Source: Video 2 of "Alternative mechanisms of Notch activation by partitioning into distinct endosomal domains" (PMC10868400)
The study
The authors use cultured Drosophila cells to ask where the receptor Notch sits on the endosome membrane and how this relates to its ligand-independent activation. They vary Notch regulators and endosomal sorting components. Deltex (Dx) is a ubiquitin ligase that binds the intracellular domain of Notch and was already known to promote its endocytosis.

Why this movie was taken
It is the Dx-expressing condition, filmed live to complement fixed-cell staining; a separate movie shows control cells without added Dx. S2R+ cells are transfected with Notch tagged with EGFP in its intracellular domain (green) and human Caveolin-1-mRFP (red), used as a reporter for cholesterol-rich membrane. A far-red SNAP-2xFYVE endosome marker was also imaged, but the caption lists only green and red for this movie. Single panel; spinning disc confocal, average projection of three planes, one frame every 10 s for 10 min at 25°C; printed clock in min:s. Scale bar 2 µm.

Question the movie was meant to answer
When Dx is expressed, where are the Notch and Cav1 signals relative to each other on the endosome, and how do they behave over time?

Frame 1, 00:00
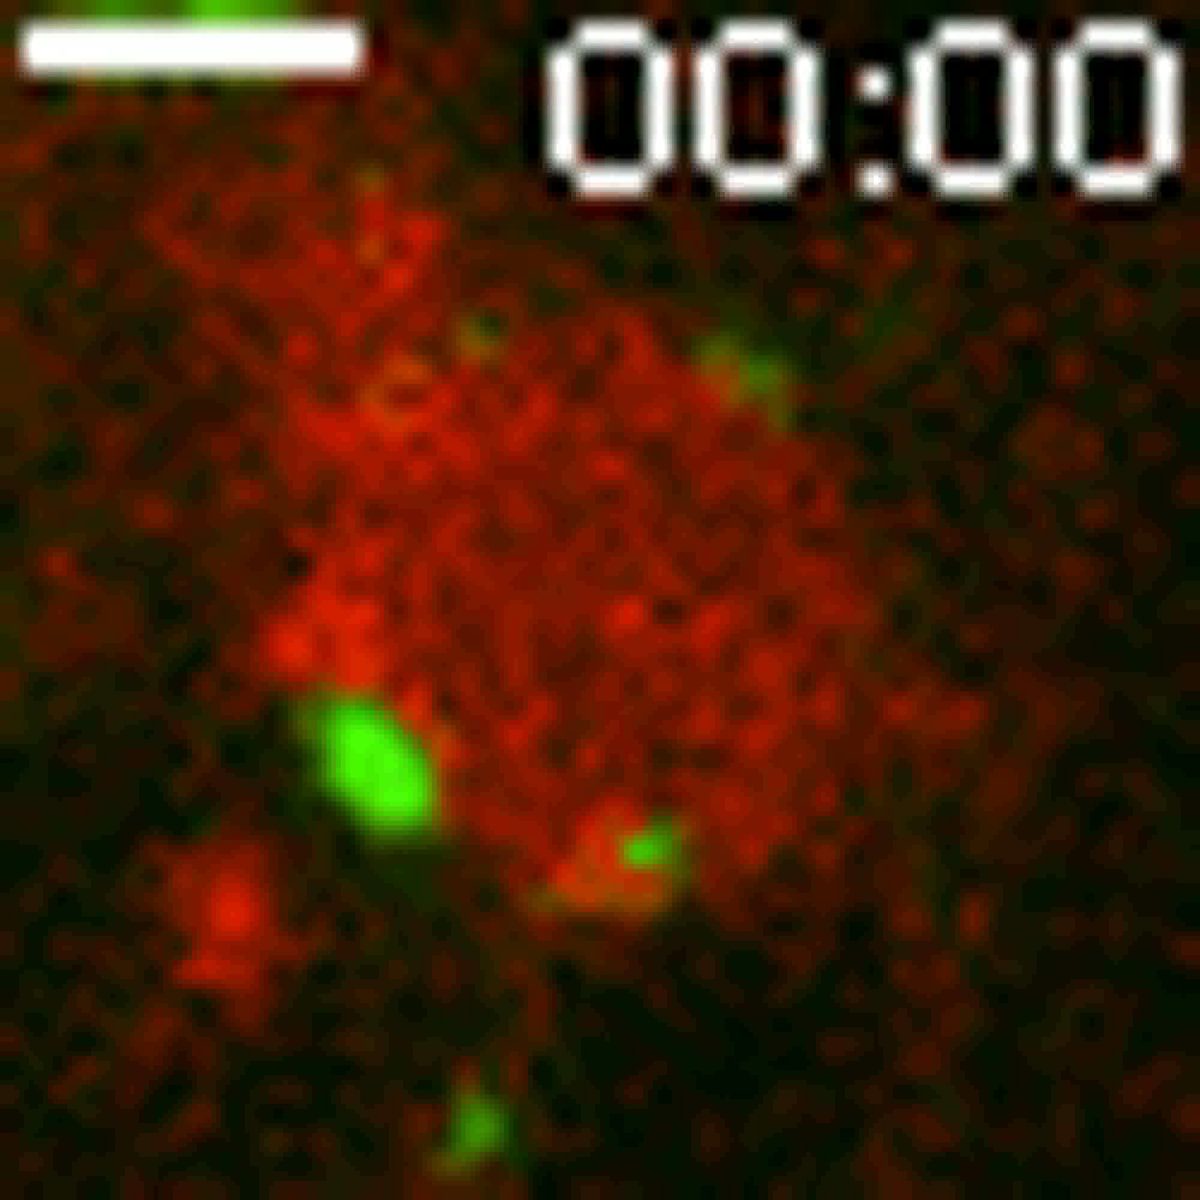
Notch is a transmembrane receptor that, besides signalling at the surface when bound by ligand, can be endocytosed and activated without it. Its fate depends on where it sits on the endosome: ESCRT-mediated sorting into internal vesicles takes it away from the cytosol and toward degradation, while receptor kept on the limiting membrane can still be cleaved to release its intracellular domain. Deltex binds that domain and promotes Notch uptake; in earlier work at 25°C it held Notch at the edge of late endosomes, in compartments lacking a marker of cholesterol-rich membrane [PMC4032575]. The experiment asks whether, with Dx expressed, Notch occupies the cholesterol-rich membrane reported by Cav1 or a separate domain, and whether that arrangement lasts.

Here Cav1 marks a rounded compartment roughly 3.5 µm across, probably an enlarged endosome, though the FYVE marker that would confirm this is not shown. Cav1 signal extends across its face as well as its edge, which could be limiting membrane caught in the three averaged planes or internal membrane. Notch does not coat the compartment evenly; it is concentrated in a few peripheral patches. The largest, just under 1 µm long, abuts a Cav1-rich stretch with little overlap, whereas a smaller one partly overlaps Cav1. Other Notch puncta lie apart and may be separate vesicles. One frame cannot show whether the patches are attached or stable.

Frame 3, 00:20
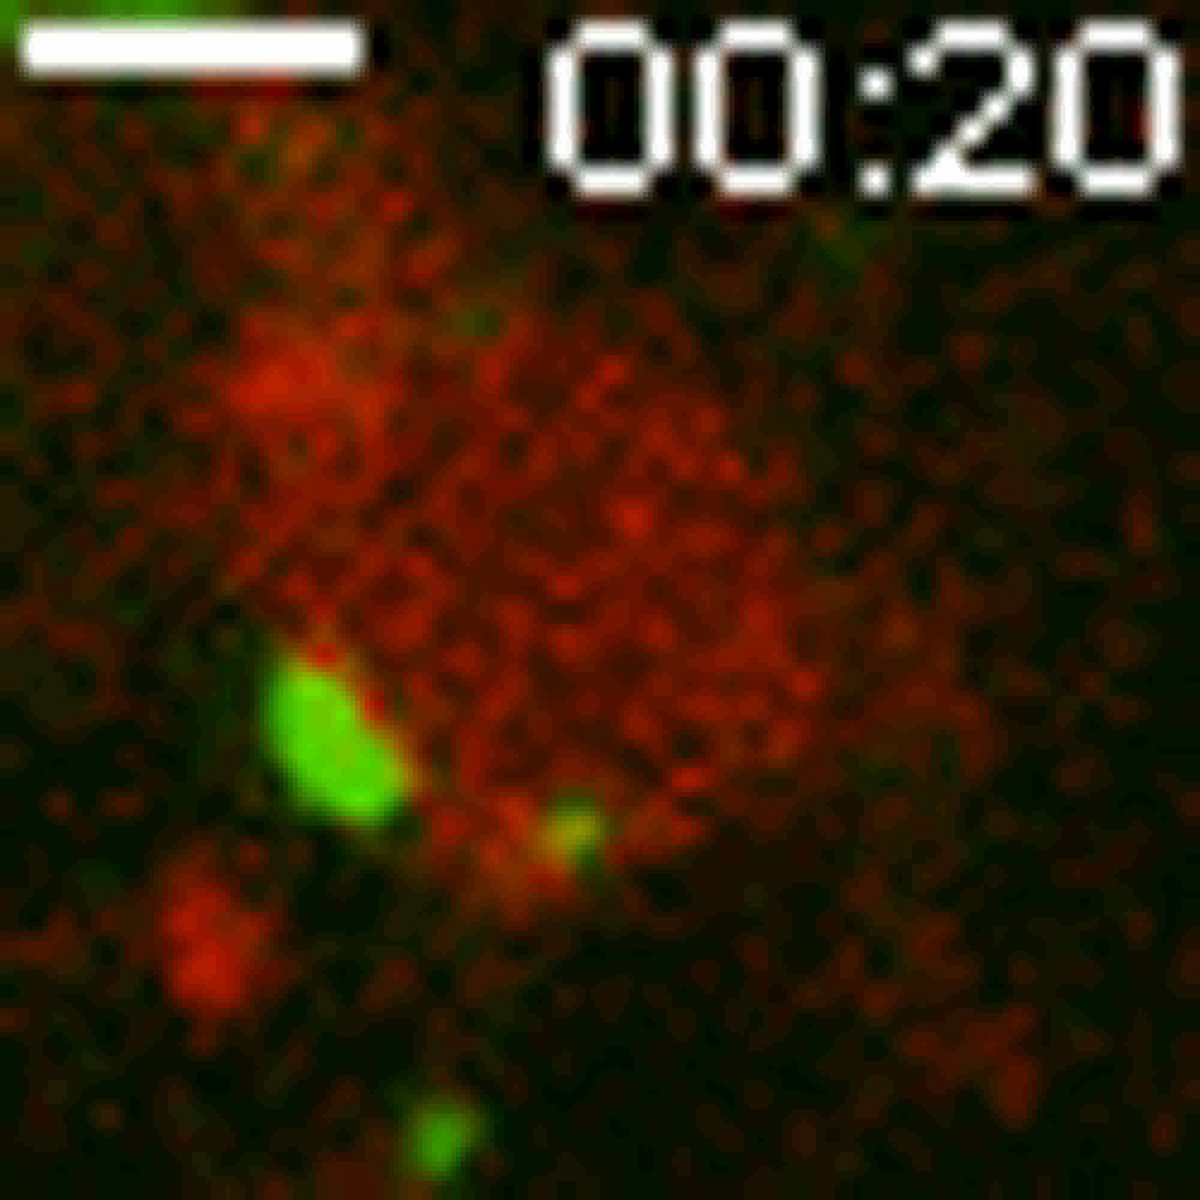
The largest Notch patch holds its place on the edge of the Cav1 compartment through 20 s, and it shifts by about 0.3 µm in the same direction as the compartment and its neighbours. This supports attachment, or at least close tethering, but it is too brief to show a lasting domain.

The Cav1-rich stretch that abutted this patch is not fixed to it. The brightest Cav1 lies progressively farther along the edge, more than 1 µm away by 00:20, while Notch stays behind. Cav1-rich membrane may be rearranging laterally or a separate carrier may be moving past; because that farther stretch was already bright at 00:00, the end nearest Notch may also simply have faded.

The smaller Notch patch moves about half a micrometre, much as the compartment does, and now overlaps Cav1 more. The large patch also gains some Cav1 overlap along its inner side, so Notch is not strictly segregated here. Notch on the opposite edge is lost by 00:10, probably because a loosely associated vesicle left or moved out of focus; degradation need not be involved.

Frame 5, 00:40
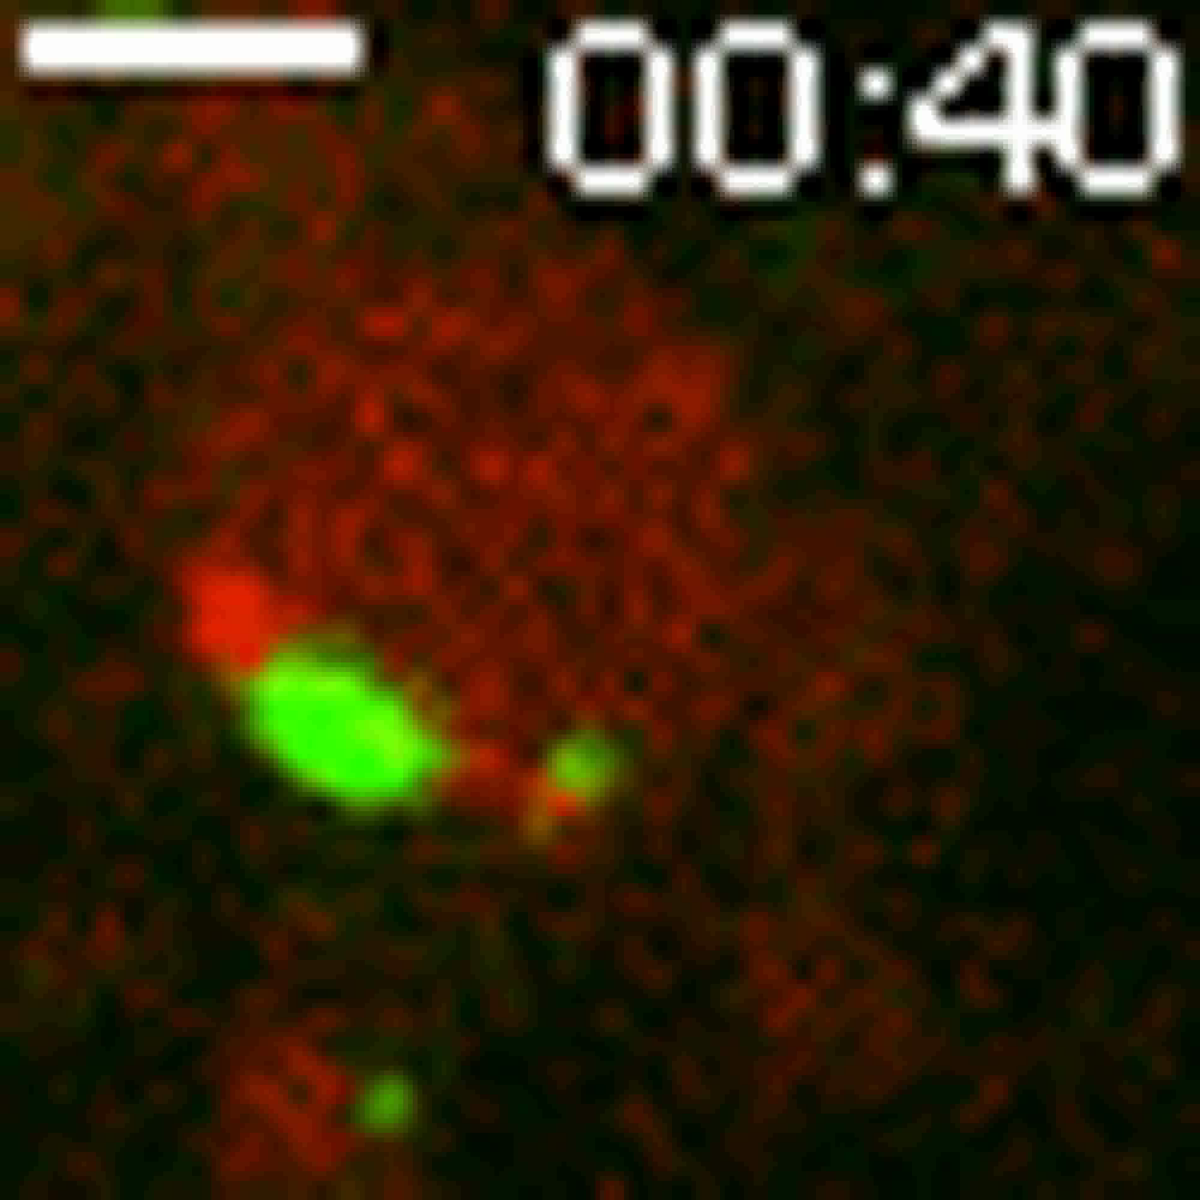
The Notch patch grows as well as changing shape, and Notch and Cav1 now lie in neighbouring stretches along the compartment's edge, as expected if Notch occupies membrane distinct from the Cav1-rich domains. The patch first lengthens into a crescent about 1.6 µm long following the edge at 00:30, then is shorter and thicker by 00:40. Its total Notch signal rises by about 70% between 00:20 and 00:40, so reshaping alone cannot explain this: either receptor joined the patch or more of it came into focus. A tethered vesicle turning through the focal planes could look similar.

Between 00:30 and 00:40 a compact Cav1-rich spot appears where the Notch crescent had ended, meeting Notch at a sharp boundary. Cav1 membrane may have slid in as Notch drew back, or a Cav1 carrier may have docked or come into focus. A thinner Cav1 stretch spans the gap to the small Notch patch, which now overlaps Cav1 less than at 00:20, so its earlier overlap was probably transient or projected.

Away from the compartment, a separate Cav1 structure moves about 1 µm to lie beside a Notch punctum. They touch without merging, and fusion is not evident.

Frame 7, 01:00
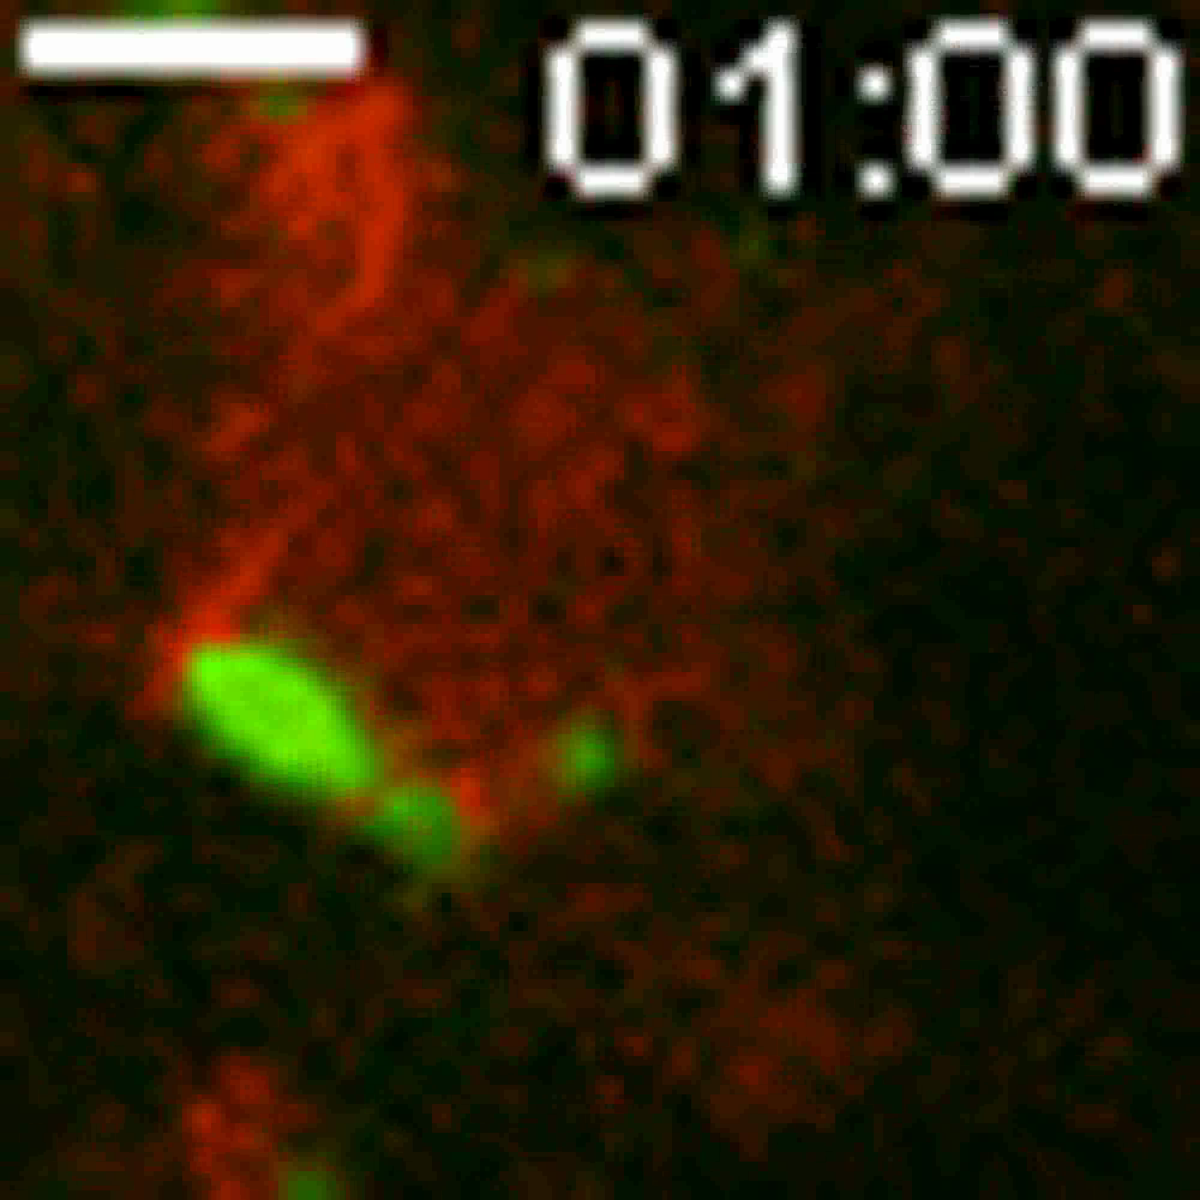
The large Notch patch behaves as a deformable domain that can redistribute along the endosome edge without spreading over the whole compartment. By 00:50 it has stretched to about 1.7 µm, and by 01:00 it is a bright main patch with a dimmer Notch segment at its end. The patch may have partly divided, but a faint signal already lay near that tip at 00:50, so a separate Notch vesicle could have come into focus instead.

Cav1 membrane reshapes beside it. The compact Cav1 spot becomes a thin streak along the edge, still meeting the end of the Notch patch, and another Cav1 spot adjoins the dimmer segment. The main patch contains slightly more Cav1 signal, so separation is incomplete or the two are projected together. The small Notch patch barely moves and separates further from Cav1.

On the far side, Cav1-rich membrane appears by 00:50 with almost no Notch. The distant Cav1–Notch pair shifts together, suggesting physical association.

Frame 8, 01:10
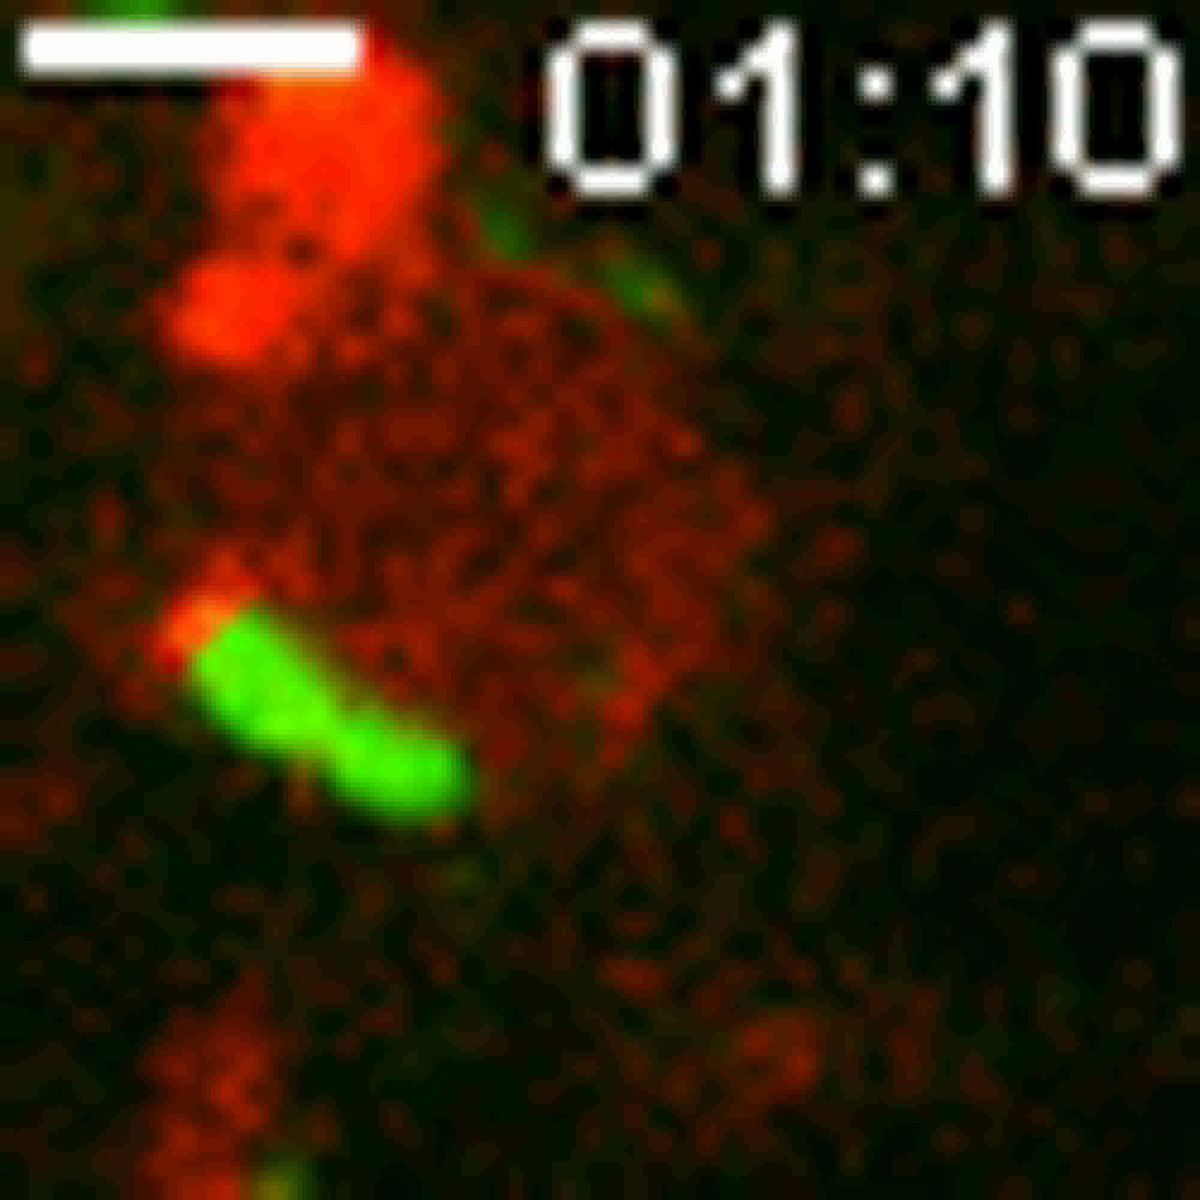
The Notch domain stays on the same stretch of endosome edge while Notch redistributes within it. The dim segment is now nearly as bright as the main patch and joined to it by a narrow waist, while the main patch is shorter and the whole stays about 2 µm long. This weakens the idea of division at 01:00: Notch probably flowed between two connected lobes, although a neighbouring vesicle moving into focus and overlapping could look alike. The small Notch patch is almost gone, and whether it joined the larger domain or left focus is unseen.

Cav1-rich membrane shortens from a streak to a compact spot, still capping one end of the Notch domain with slight overlap. Near the opposite pole, large Cav1 masses brighten within 10 s, too fast for new synthesis, so Cav1 membrane probably moved in or came into focus. They contain no obvious Notch. Two faint Notch patches now lie just outside a thin Cav1 rim nearby, perhaps docked vesicles or small domains.

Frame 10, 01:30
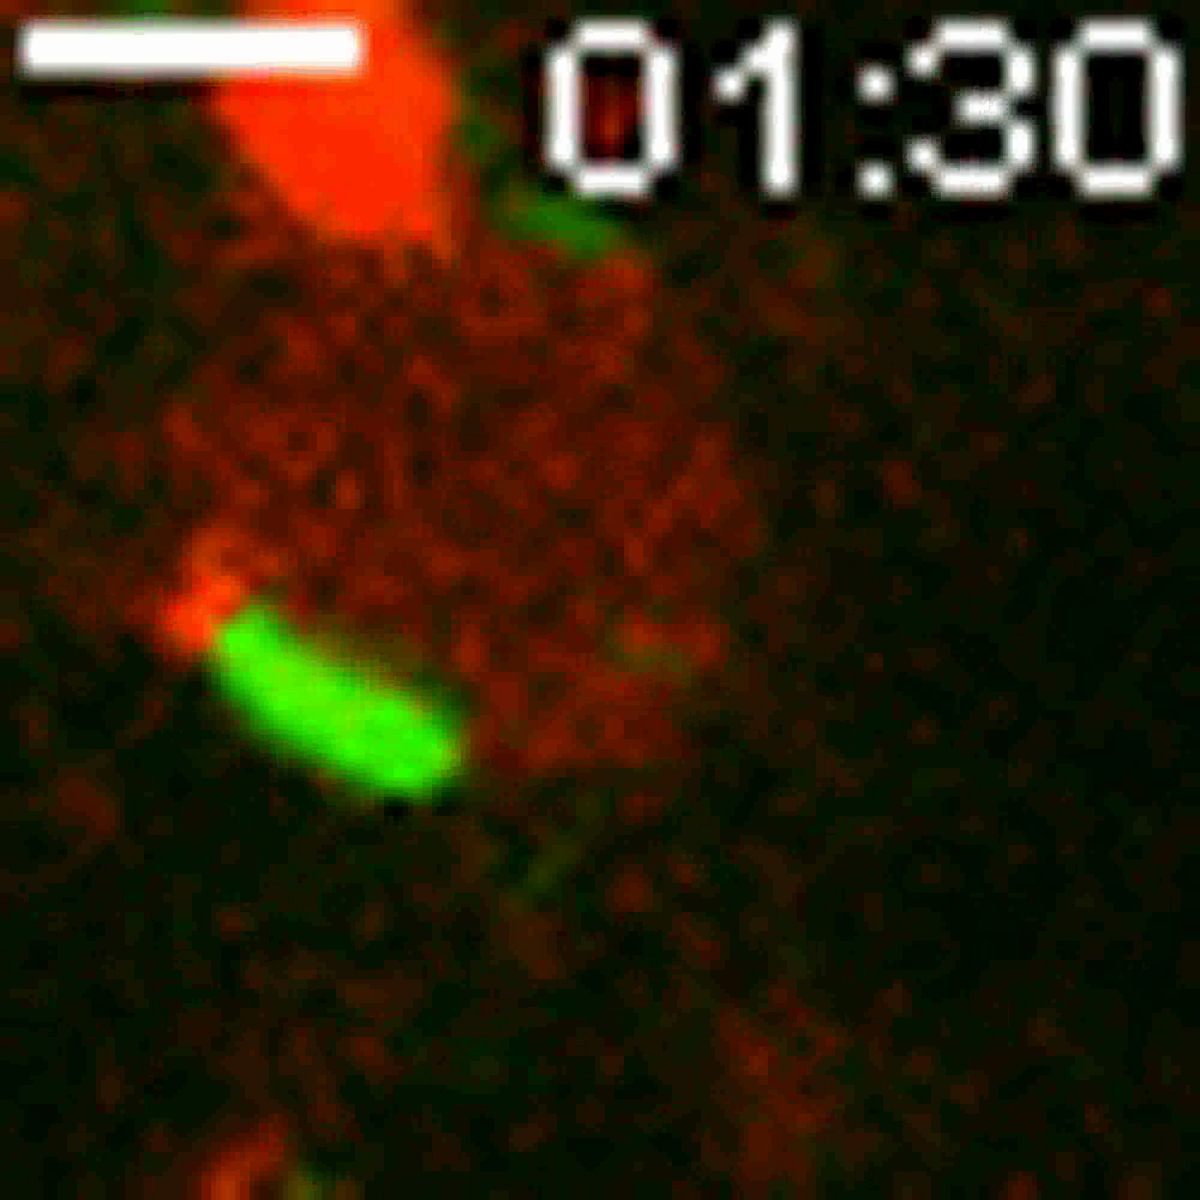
The Notch lobes become one continuous domain: the waist seen at 01:10 is gone by 01:20, and by 01:30 Notch forms a smooth, gently curved band about 1.7 µm long on the same edge of the endosome. Filling in so quickly without spreading around the rim fits receptor that is mobile inside a patch but held at its border. Fusion of a tethered vesicle, or a change in tilt, remains possible.

Cav1 still caps one end of the band and now overlaps Notch less, extending away from it along the edge. A second Cav1 spot touches the opposite end only at 01:20, so Cav1 membrane need not flank both ends to keep Notch confined.

Near the other pole, the smaller Cav1 mass stands apart at 01:20 and is gone by 01:30, while the larger one extends toward the endosome. They may have merged, or the smaller one left focus; its mobility suggests a separate carrier. The faint Notch patches there give way to a short arc on the rim beside Cav1, perhaps by coalescing.

